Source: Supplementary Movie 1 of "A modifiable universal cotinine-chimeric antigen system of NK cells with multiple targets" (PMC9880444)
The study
The authors engineer the human NK cell line NK92 to carry a chimeric antigen receptor that binds cotinine (α-Cot-NK92 cells). Cotinine-tagged conjugators against HER2 (antibody) or EGFR (affibody) are meant to link these cells to tumor cells. They test this system in culture and in mice.

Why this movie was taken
It is part of the live imaging of contacts between α-Cot-NK92 cells and AU565 human breast cancer cells (HER2+ EGFR+), co-cultured on anti-CD44-coated glass. NK cells carry LysoSensor Green (acidic compartments, including lytic granules); AU565 cells carry CellTrace Far Red DDAO-SE, apparently shown in blue. Propidium iodide in the medium marks dead cells; its display colour is not stated. Fluorescence appears overlaid on a grey transmitted-light image. Single panel, 73 frames, 180 × 180 pixels. No clock or scale bar is visible in the frames supplied, and the frame interval is not given. Whether a conjugator is present, and which one, is not stated for this file.

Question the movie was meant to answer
What happens to the NK cells and the AU565 cells when they come into contact?

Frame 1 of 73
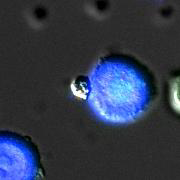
This system pairs a killer cell with its prey. α-Cot-NK92 cells carry a receptor that sees only cotinine, so a cotinine-tagged HER2 or EGFR binder must bridge them to AU565 cells; native NK receptors and adhesion molecules can also engage the target. In NK cells generally, firm contact builds an immune synapse, lytic granules converge on it, and perforin and granzymes are released into the cleft. Perforin pores can then admit propidium iodide, and a dying target rounds, blebs or leaks its cytoplasmic dye. The movie asks which of these steps follow contact, though we don't know whether a bridge is present here.

At the start, the central AU565 cell looks intact: it is rounded, smooth-edged and filled with CellTrace, with no clear sign of propidium iodide entry. A second AU565 cell lies partly in view and also retains its dye. The cell just entering view on the far side of the central target carries LysoSensor signal and is probably an NK cell; a gap still separates the two. The small refractile body touching the target's opposite side seems too small for a whole NK92 cell and is probably debris or a cell fragment. No NK synapse with the central target is evident yet.

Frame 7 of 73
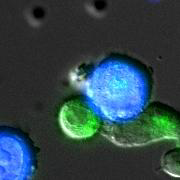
Two NK cells have now found the central AU565 cell, and they appear to be at different stages of engagement. A round NK cell settled beside the target by frame 3 and pressed directly against its membrane by frame 6. Its brightest LysoSensor patch, at first away from the target or toward the debris, now lies in the target-facing half near the edge of the contact. This fits early granule polarisation, in which the microtubule-organising centre carries granules toward the synapse, but rotation of the whole cell could look similar.

The second NK cell arrives elongated, crawling in from the opposite side and spreading a broad, granule-poor front along the target's lower border. Its acidic compartments are still clustered behind, as is typical of migrating lymphocytes, so it is probably still scanning or just adhering. Anti-CD44 on the glass may aid this crawling.

The AU565 cell remains round and dye-filled, so contact has not yet produced visible killing.

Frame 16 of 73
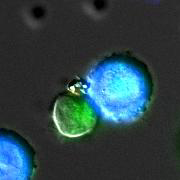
An NK cell now settles into a hold on the central AU565 cell, but it is probably not the round cell that arrived first. At frame 8 the elongated crawler has pushed its granule-poor front up the flank where the round cell sat, while a round cell lies out of focus beside its rear, probably the first arrival displaced and lifted off the glass. The cells overlap, so this swap is not certain; I call the cell that stays the first NK cell. A round cell drifts off on the other side by frame 9.

The remaining cell stretches along the flank at frame 9, then rounds up by frame 10 and keeps its contact. A rounded cell flattened against its target is how NK conjugation is defined in other work (PMC3945532). Its LysoSensor-rich compartments first sit toward one end of the contact, then shift until about 60–70% of the signal lies in the target-facing half at frames 13–16. This sustained bias fits granule polarisation, probably by dynein-driven transport and movement of the microtubule-organising centre, although degranulation is not shown.

The central AU565 cell stays round and dye-filled. Its LysoSensor signal roughly doubles by frame 16, and the second AU565 cell's rises alongside although no NK cell touches its visible part. Dye loading into the AU565 cells' own acidic compartments therefore fits better than granule transfer; this is not propidium iodide entry.

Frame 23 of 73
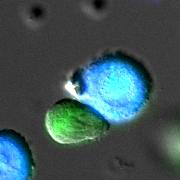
The first NK cell's hold on the central AU565 cell loosens and then re-forms. At frame 17 it pushes a thin process from the side away from the target. By frames 18–19 this becomes a broad extension that blurs out of focus, so it probably lifts off the glass, while the LysoSensor-rich body stays at the contact. At frame 20 the tip of the extension comes up to the margin of the second AU565 cell, so one NK cell may be touching both targets, though the blur leaves true contact uncertain. By frame 21 the body has mostly pulled away from the central cell, with its extension swung round to another side. It then presses back and, by frame 23, spreads along the target's flank with a tapering, granule-poor end.

LysoSensor signal is now strongest toward the opposite end, away from most of the contact. The earlier polarisation was therefore reversible, perhaps because activating signals were too weak or brief to sustain arrest; renewed actin-driven crawling probably repositioned the granules.

The AU565 cell remains round and dye-filled, so this probing has caused no visible lysis.

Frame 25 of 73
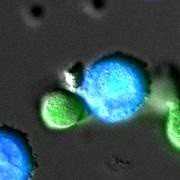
The first NK cell gives up its spread along the AU565 cell and shrinks its contact, while another NK cell reaches for the target from the opposite side. At frame 24 the first cell's body draws back into a wedge whose point still meets the target. By frame 25 it is rounder and farther back, joined by a short tapering neck. This probably reflects cortical actomyosin contraction against remaining adhesion, perhaps through LFA-1 and ICAM-1. LysoSensor signal fills the rounded body but is weak in the neck, so the granules are not gathered at the remaining contact.

Across the target, an NK cell comes into focus at frame 24. By frame 25 a broad, blurred extension reaches the AU565 margin, probably above the glass, so true membrane contact is uncertain. Whether this is the earlier visitor cannot be told.

The AU565 cell stays round and keeps its CellTrace, so repeated, changing contacts still bring no visible lysis.

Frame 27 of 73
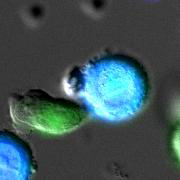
The NK cell now turns from probing to leaving, sending a new front away from the central AU565 cell while its other end stays attached. "Gives up" at frame 25 was premature: by frame 26 the cell has rounded back against the target, its LysoSensor signal concentrated in the lower, target-facing part, with a small pointed process on the far side. By frame 27 it is stretched out, with a broad, ruffled, granule-poor sheet spreading close to the second AU565 cell. Its acidic compartments lie mid-body, behind that sheet. This is the layout of a crawling lymphocyte: Arp2/3-driven actin probably pushes the front, while residual adhesion holds the narrowing rear. The brief granule bias at frame 26 again fails to last, so any synapse signal was probably too weak to arrest the cell.

The NK cell across the target has also withdrawn its extension by frame 26. The central AU565 cell stays round and dye-filled, so neither encounter has visibly killed it.

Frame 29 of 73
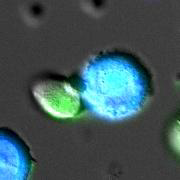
The NK cell does not leave after all: it briefly spans the two AU565 cells, then recoils onto the central one, so "leaving" in my last note was premature. At frame 28 its rounded front reaches the edge of the second AU565 cell, while a narrower, LysoSensor-poor rear stays on the central target and the acidic compartments pack into the mid-body. By frame 29 the front has withdrawn and the cell is compact again. Adhesion at the rear probably outlasted the new front's grip, letting actomyosin contraction pull the body back.

LysoSensor signal now lies mostly in the half toward the central target, with the far end poor in granules. This could be renewed polarisation, but a front that collapses toward its anchored rear would leave the same layout, and earlier biases did not last.

Both AU565 cells keep their CellTrace, and the central one stays round, so touching two targets has visibly killed neither.

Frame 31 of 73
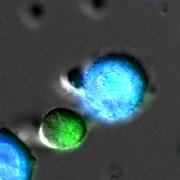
The NK cell repeats its stretch-and-recoil cycle, and this time slides toward the gap between the two AU565 cells, keeping at most a slender hold on the central one. At frame 30 it pushes a broad, ruffled, granule-poor front away from the target, with its acidic compartments mid-body and a tapered rear still at the target's margin. By frame 31 it has rounded up lower on the target's flank, with a faint, blurred strand at the near-contact and an out-of-focus process reaching toward the second AU565 cell. Actomyosin contraction probably pulled in the front while the rear adhesion slipped or thinned into a tether.

LysoSensor signal again fills the half nearer the central target, but that half was the rear of the stretched cell, so this favours collapse of a crawling layout over true synaptic polarisation.

The other NK cell moves out of view; a small LysoSensor-positive spot on the target's far margin may be a fragment or process tip. Both AU565 cells retain CellTrace, with no visible lysis.

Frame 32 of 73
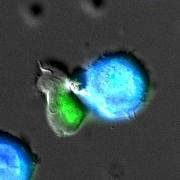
The NK cell reverses its slide and re-engages the central AU565 cell. It gives up the process aimed at the second AU565 cell and flattens along the target's near flank, up to the refractile body still stuck there. A thin, folded, granule-poor sheet now borders its far side and extends into a lobe past that body, with a fine filament at the tip. Renewed actin polymerisation probably drives this spreading, perhaps with grip from the anti-CD44 on the glass; the filament could be a filopodium or a retraction fibre.

LysoSensor-bearing compartments pack into a tighter mass in the target-facing half. That could be granule polarisation, but a thin actin-rich sheet also excludes organelles and would push them to this side, so the layout alone doesn't show a lytic synapse. Because the sheet forms mainly away from the AU565 cell, crawling or scanning fits at least as well.

The central AU565 cell remains round and CellTrace-filled, with no visible lysis.

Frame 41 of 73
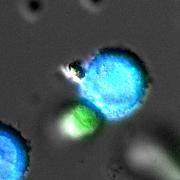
The NK cell stays tethered to the central AU565 cell while its front keeps trying to crawl elsewhere. The broad flank contact of frame 32 is lost by frame 33. The cell sends ruffled, granule-poor fronts in alternating directions: toward the second AU565 cell at frame 33, into open space at frame 34, back to the second cell's margin by frame 36, and away again at frame 38, where it is stretched longest. By frame 39 it has snapped back against the target, trailing a process. At frame 40 a blurred extension, probably raised above the glass, reaches toward the second AU565 cell once more, and by frame 41 the cell is a compact ball, itself blurred as if lifted off.

Its hold on the central target outlasts several fronts, so adhesion there is probably stronger than the front's grip. LysoSensor signal stays mostly mid-body or target-side throughout, including while the cell stretches away, so its target-facing bias at frame 41 still doesn't demonstrate a lytic synapse.

Another elongated, weakly LysoSensor-positive cell, probably NK, approaches out of focus. Both AU565 cells keep CellTrace; slight roughening of both margins suggests surface projections or focus rather than contact-induced killing.

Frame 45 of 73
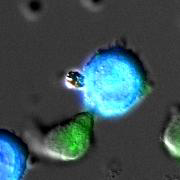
The NK cell runs another stretch-and-recoil cycle between the two AU565 cells, and its granules track its crawling rather than its target. By frame 42 it has settled back into focus, with LysoSensor signal filling the target-facing half behind a clear rim. By frame 43 it drives a ruffled, forked, granule-poor sheet toward the second AU565 cell, and the acidic compartments shift into a band mid-body, leaving the target-facing end dim. A lytic synapse should hold granules at the contact, so this shift further weakens the case for polarisation at frame 41. The front narrows to a lobe at the second cell's margin by frame 44, then becomes a blurred process, probably lifted off the glass, as the body contracts into a wedge still tapering to the central target.

The neighbouring NK-like cell also extends and rounds back without clear contact. A LysoSensor-positive tag on the central target's far margin persists without it, perhaps a fragment left by an earlier visitor. Small projections sprout from the AU565 surface, but both targets keep CellTrace.

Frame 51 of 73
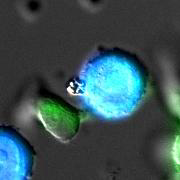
The NK cell keeps cycling between crawling and recoil while anchored to the central AU565 cell, and its granules swing too freely for a stable lytic synapse. At frame 47 it stretches toward the second AU565 cell, with its brightest LysoSensor focus at the end farthest from the central target. By frame 48 it is a ball with signal in the half facing that target, a bias that lasts through frame 49. At frame 50 it pushes out two granule-poor lobes, and the acidic compartments gather where they branch. Competing actin-driven fronts probably formed, then contracted by frame 51, when only a thin, weakly LysoSensor-positive strand links the compact body to the target.

Across the target, another NK cell reaches the LysoSensor-positive tag at frame 48, then pulls back. The tag may therefore be the anchored end of a fine tether rather than the fragment I suggested.

Both AU565 cells keep their CellTrace, with no visible lysis.

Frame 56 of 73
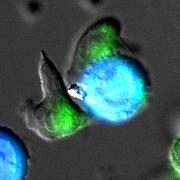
A new NK cell patrols the central AU565 cell's surface while the first holds its anchor and probes outward. The newcomer lays a broad, granule-poor front along the target's far flank at frame 52, then glides around its margin, its acidic compartments travelling roughly a quarter of the way round by frame 56, when its front nears the refractile body. Its LysoSensor-rich compartments trail behind the front through frame 55, and thin strands at its rear are probably retraction fibres. By frame 56 they extend from the contact into a lobe pointing away from the target, so this looks like actin-driven scanning rather than synaptic arrest.

The first NK cell keeps its acidic compartments mostly in its target-facing half, a steadier bias than before. Yet its fronts keep changing and fork into two granule-poor lobes by frame 56, so rear anchoring explains the layout as well as weak polarisation does.

The newcomer's trailing edge runs down to the LysoSensor-positive tag at frames 52–53, and fine strands still lie along the flank it vacates at frames 54–55. That suggests the tag is an adhesive spot where crawling rears catch, though a fragment the newcomer merely passed over would look similar; by frame 56 no link to it is visible. Both AU565 cells retain CellTrace, without visible lysis.

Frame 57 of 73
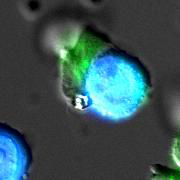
The first NK cell has lost its long-held anchor on the central AU565 cell, and an NK cell, probably the newcomer, now occupies the neighbouring flank. The newcomer was already gliding this way, and its granule-poor front now curls around the refractile body, which has shifted along the target's margin in the same direction, probably pushed by actin-driven spreading. The body's easy displacement supports loosely attached debris.

The first cell's fate is unclear. A blurred lobe joins the flank cell at a bright pinch, away from the target; it could be the first cell lifted off the glass and overlapping the newcomer, or the newcomer's own raised process.

LysoSensor signal runs in streaks along the flank, brightest beside the target membrane. That could be early granule polarisation, but compartments trailing a scanning front would look similar, and overlap could confuse the layout. Both AU565 cells keep their CellTrace, and the central one stays round, without visible lysis.

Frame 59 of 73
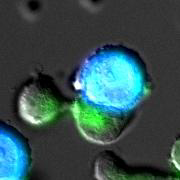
The newcomer NK cell keeps gliding around the central AU565 cell and now tows a partner. By frame 58 its front has passed the refractile body, which is left behind on the target's flank, and by frame 59 the cell is rounder beneath the target, with a granule-poor edge still wrapping the margin. Its LysoSensor-rich compartments stay in the rear half, so actin-driven scanning still explains the layout better than synaptic arrest.

The blurred lobe of frame 57 follows the newcomer and settles into focus as a rounded, LysoSensor-positive cell joined to its rear by a thin neck. This favours the first NK cell, lifted off the glass, over a raised process. It has probably swapped its anchor on the target for one on its neighbour. A division bridge would look similar, but two NK cells were separate at frame 56.

Another NK cell extends a granule-poor front nearby. Both AU565 cells keep their CellTrace, with no visible lysis.

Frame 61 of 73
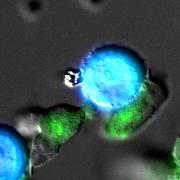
The two NK cells part company: the newcomer glides on around the central AU565 cell while the first heads for the second AU565 cell. Their neck leads at frame 60 to a LysoSensor-positive knob, which stays at the central target's margin at frame 61 after the newcomer has moved away. The first cell's anchor was therefore probably on the target, or returned there, so my claim that it had swapped to its neighbour now looks doubtful. The knob resembles the older tag on the far margin, suggesting such tags may be adhesive rear ends left by crawling NK cells.

By frame 61 the first cell spreads a folded, granule-poor sheet to the second target's edge, with its brightest acidic compartments mid-body. The newcomer's granule-poor front passes the older tag, while its LysoSensor signal stays behind. Actin-driven crawling explains both layouts better than lytic synapses do.

Both AU565 cells retain CellTrace, with no visible lysis.

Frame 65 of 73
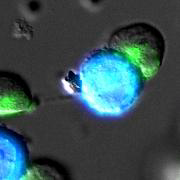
The first NK cell finally pulls its rear free of the central AU565 cell, leaving only a fine tether. It rounds up at frame 62, then crawls away past the second target by frame 63, drawing its attached rear into a beaded neck. By frame 64 the LysoSensor-positive knob sits on the NK cell's own tail, joined to the target by a thin strand that persists at frame 65. That strand is probably a membrane tether or retraction fibre. This knob was thus a uropod-like rear that was recovered, not a tag left behind as I suggested.

The newcomer keeps gliding around the central target, shifting markedly between frames 64 and 65 and completing a lap since frame 52. Its acidic compartments now line the contact beneath a granule-poor dome, the clearest target-facing bias for this cell. That fits granule polarisation, but a cell still sliding has not formed an arrested lytic synapse. The older tag no longer stands out on the margin once the newcomer has swept over it, so the cell may have dislodged it or carried it off.

Another NK cell now contacts the second AU565 cell. Both targets keep CellTrace, with no visible lysis.

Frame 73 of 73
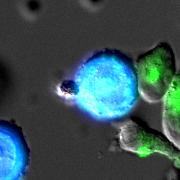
The newcomer NK cell loses its granule bias and turns back, so the movie ends without an arrested lytic synapse. Its acidic compartments stay against the central AU565 cell through frame 68 while the cell glides on in the same direction as before, starting a second lap and trailing a fine strand, probably a retraction fibre, along the flank it vacates. Only at frame 69 does it reverse, stretching a granule-poor front back along the target. By frame 70 it has rounded up with its LysoSensor focus near the cell centre, where it remains at frame 73. The polarisation I considered at frame 65 was therefore transient; renewed crawling probably repositioned the granules.

From frame 66 no tether can be followed to the first NK cell, though a faint stub remains by the central target at frame 67. A cell that is probably the first NK cell rests against the second AU565 cell through frame 68, then leaves view; that target's other visitor has gone by frame 70. Two more NK cells arrive: one touches the newcomer, while another brings a granule-poor front to the central target's lower margin.

Both AU565 cells remain CellTrace-filled, without visible lysis. Repeated contact did not kill them here, but without knowing the conjugator or elapsed time, this cannot show whether the receptor works.

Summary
Α-Cot-NK92 cells are expected to kill AU565 cells when a cotinine-tagged binder, or native receptors, triggers a synapse that delivers lytic granules to the contact. Here the NK cells adhere and scan without visibly killing. A round NK cell touches the central AU565 cell by frame 6 but is probably displaced at frame 8 by a second, crawling cell, which stays (the first NK cell of these notes). That cell rounds up against the target and biases its acidic compartments toward it by frames 13–16, then loosens its hold by frames 17–21. From frames 24 to 56 it cycles between crawling and recoil: granule-poor fronts, probably actin-driven, extend away, several times to the second AU565 cell's margin (frames 28, 36, 44), and collapse toward a persistent attachment. It slips off that flank at frames 57–61, and its tether can no longer be followed from frame 66. A newcomer circles the central target from frame 52, completes a lap by frame 65 and moves on the same way to frame 68, with its compartments lining the contact at frames 65–68, then reverses at frame 69. More NK cells arrive by frame 73. The frames give no elapsed times.

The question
The movie answers this partly. Contact makes NK cells spread, scan, anchor and recoil, and their LysoSensor-bearing compartments face the target only for spells (frames 13–16, 48–49, 65–68), often shifting with the crawling body instead (frames 43, 47). Granule delivery is not shown. The central AU565 cell keeps its size, shape and CellTrace to frame 73, without blebbing or a rise in any propidium iodide signal. That absence is informative: in other movies of this paper AU565 cells bleb or round up after NK contact and then take up clearly visible propidium iodide. CellTrace retention alone is weaker evidence, because dying AU565 cells there stay bright. In one of them (Video_3.avi) blebbing began within about three frames of granules facing the contact, so a short-lived bias does not by itself rule out a lytic hit. The four files share one caption about cytolytic action, which does not say what differs between them. Without the conjugator, frame interval or a matched control, this movie cannot tell whether the receptor was unbridged, too weakly triggered, or simply watched too briefly.

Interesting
First, the central AU565 cell's LysoSensor signal more than doubles by frame 16, then rises only slowly. The second AU565 cell follows a similar course, although no NK cell touches its visible part at first, and AU565 cells in Video_2.avi also brighten early. LysoSensor from the medium or leaking from NK cells probably loads the AU565 cells' own acidic compartments, rather than granules being transferred. The rise is clear, its source uncertain; AU565 cells alone, or given NK-conditioned medium, would separate these.

Second, the first NK cell's rear attachment outlasts many fronts (frames 32–56) and ends as a tether (frames 64–65). In other work, NK cells that finish conjugation often stay attached while visibly trying to migrate away, and IL-2-activated cells did so for 110 minutes on average (PMC3945532). Strong target adhesion with weak arrest signalling would fit. I am moderately confident; blocking LFA-1, imaging calcium and adding a conjugator would test it.

Third, a LysoSensor-positive tag appears on the target's far margin at frame 30, is faint at frames 32–41, stands out again from frame 42 and persists to about frame 61, and is gone once the newcomer has swept past by frame 65. It could be a shed NK fragment later carried off, or an adhesive spot where crawling rears catch, since the newcomer's trailing edge runs down to it at frames 52–53. Confidence is low; an NK membrane label with confocal imaging could decide.

